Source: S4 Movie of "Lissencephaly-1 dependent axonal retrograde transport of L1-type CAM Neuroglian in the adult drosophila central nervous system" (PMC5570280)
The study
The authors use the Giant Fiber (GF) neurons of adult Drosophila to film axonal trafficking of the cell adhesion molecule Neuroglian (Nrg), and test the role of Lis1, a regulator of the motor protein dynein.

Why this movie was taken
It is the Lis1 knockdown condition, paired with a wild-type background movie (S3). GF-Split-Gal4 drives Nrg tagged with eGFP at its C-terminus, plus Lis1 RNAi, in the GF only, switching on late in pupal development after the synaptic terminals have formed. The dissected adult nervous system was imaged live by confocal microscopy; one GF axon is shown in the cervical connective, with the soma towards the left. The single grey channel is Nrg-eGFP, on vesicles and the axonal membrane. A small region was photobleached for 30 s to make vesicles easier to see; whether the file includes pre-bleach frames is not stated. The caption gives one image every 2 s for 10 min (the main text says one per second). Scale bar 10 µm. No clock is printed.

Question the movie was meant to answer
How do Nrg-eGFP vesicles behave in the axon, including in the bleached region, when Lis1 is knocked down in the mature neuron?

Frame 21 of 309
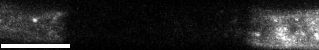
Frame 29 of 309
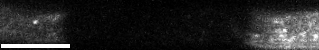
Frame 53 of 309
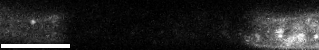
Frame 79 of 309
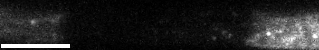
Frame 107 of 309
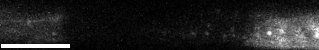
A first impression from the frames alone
Lis1 knockdown lengthens the waiting between retrograde runs more than it abolishes the runs. Seen: cargo enters almost only from the distal side. Single vesicles run at up to about 0.3–0.4 µm/s for seconds, then park for tens of seconds to minutes beside neighbours that keep moving. From the earlier comparison, about two thirds of tracked vesicles are parked over 20 s here against about a quarter in wild type, while typical run speed falls less. Established: Lis1 helps dynein form an active complex and start moving. Inference: the limiting step here is probably re-engagement after a pause rather than stepping speed.

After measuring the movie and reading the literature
Lis1 loss: vesicles restart less, perhaps stop more
In one filmed fly nerve fibre with less Lis1, vesicles heading for the cell body were parked about 61% of the time against 16% in one control fibre: they restarted less readily throughout, ran somewhat slower, and, in the later two thirds of the film only, also stopped more often.

This rests on one knockdown and one control axon, and the movie cannot test cause.

What is seen is solid. In the knockdown axon, Nrg vesicles enter the bleached stretch mostly from the synaptic side, run towards the soma and then park, some for minutes, while others pass. In the control nearly every vesicle draws a steady diagonal. Vesicles were parked 61% of tracked time against 16%, and about 31 of 56 tracks against 2 of 45 held a pause over 20 s. Frame correlation without tracking agrees.

The interpretation is partly supported. Restarting is rarer: 41 restarts in 2632 s against 17 in 400 s, ratio 0.37, and about the same early and late in the film. That favours the reader. But two things go beyond a waiting defect. Runs are slower, by about 30% (15-39% by cutoff). Stops are also more frequent over the whole film: 34 in 1292 s against 15 in 1746 s. When vesicles with known behaviour were added to the knockdown film, a dwell-only change gave 34-42% parking and too few stops; changing restart, stop and speed together gave 65% parking and 0.024 stops per second, close to the real values.

The extra stopping is the weaker part. In the first 100 frames after bleaching it is absent (5 stops against 7, ratio 0.98); it appears later (29 against 8). Parking in the knockdown also grows with time while the control's falls. A declining preparation or build-up of parked cargo could explain that, so I give the stop effect 0.45 as a Lis1 effect. Also against longer pauses: those whose start was seen have similar medians, 32 and 30 s. Bright vesicles park more than dim ones, so a mixed population is possible.

Fewer or weaker active dynein complexes per vesicle would fit, but that is inference.

The paper shows what appear to be these kymographs and reports lower flux, lower average travel velocity and about five-fold more stationary vesicles over 10-15 axons. Its velocity pools runs and waiting, so the split is new only as analysis. In rat sensory axons, LIS1 knockdown already shortened and slowed individual mitochondrial runs; in fly wing nerve Lis1 reduction instead raised mitochondrial initiation. This is a new cargo and neuron for a known kind of defect. Separating stop and restart rates, by time, in the authors' other axons would settle the open part.

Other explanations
1. Selective re-engagement defect (the reader's inference). For: restart deficit present at every time, and early stops equal wild type. Against: over the whole film stops rise 3-fold, runs are slower, and dwell-only simulations give too little parking (34-42% vs 61%) and too few stops. Likelihood as sole lasting effect 0.25.

2. Proportional motor slowing only. Against: speed falls ~30% while parked time rises ~4x; wild-type switching at slow speed gave 18% parked. 0.05.

3. Tracker or clutter artefact. Against: checks. For a small part: 17% of injected continuous runners gained a false long pause in S4. 0.03.

4. Progressive decline of the preparation or imaging. For: S4 parked time 0.47, 0.58, 0.69 by thirds, against 0.25, 0.15, 0.09 in S3; the stop increase is late only. Against: restart deficit already early, and paper means over 10-15 axons agree on direction. As source of the late stop increase 0.35.

5. Traffic jam behind parked vesicles. For: parking builds with time. Against: 0 of 29 stops were beside a separately tracked parked vesicle (running points 2%), but the tracker merges touching spots. As contributor 0.2.

6. Mixed vesicle population. For: brighter half parked 0.72, dimmer 0.45 in S4; S3 0.14 and 0.19. Against: detection favours bright parked spots. As contributor 0.3.

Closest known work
Nearest opened: PMC9025594 (adult rat DRG). LIS1 knockdown shortens and slows individual mitochondrial retrograde runs between pauses and lowers the percentage moving. Same kind of result; differs in cargo, cell and species. What is left here is separate stop and restart rates for Nrg vesicles in an intact adult fly CNS axon.

PMC5570280 (source, opened): pooled velocity, flux, stationary counts.
PMC5187584 (opened): axonal Lis1 knockdown lowers retrograde QD-NGF movement, raises stationary fraction.
PMC5797476 (opened): adult mouse Lis1 knockout DRG; transport defects, percentage moving retrogradely.
PMC4732301 (opened): adult fly wing nerve; Lis1 reduction raises mitochondrial initiation, dense-core vesicle motile fraction unchanged. Opposite sign, so the effect depends on cargo.
PMC10896695 (opened): wild-type neurons; pauses of dynein/LIS1, reserve LIS1 for restarts proposed.
PMC4976208 and PMC5413349 (abstracts only): LIS1 in load-induced force and in frequency and velocity of dynein runs.
Egan 2012 could not be opened.

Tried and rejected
First tracker had no temporal smoothing and a single threshold; replaced by three thresholds. Autocorrelation velocities in S4 are contaminated by pairs of parked spots; only the zero-lag contrast is used. The neighbour-blocking test is underpowered. Pause medians are limited by fragmentation, so rates per exposure were used. My earlier claim that more stopping and less restarting contribute equally throughout was withdrawn: early stops do not differ. S1/S2 were not quantified.

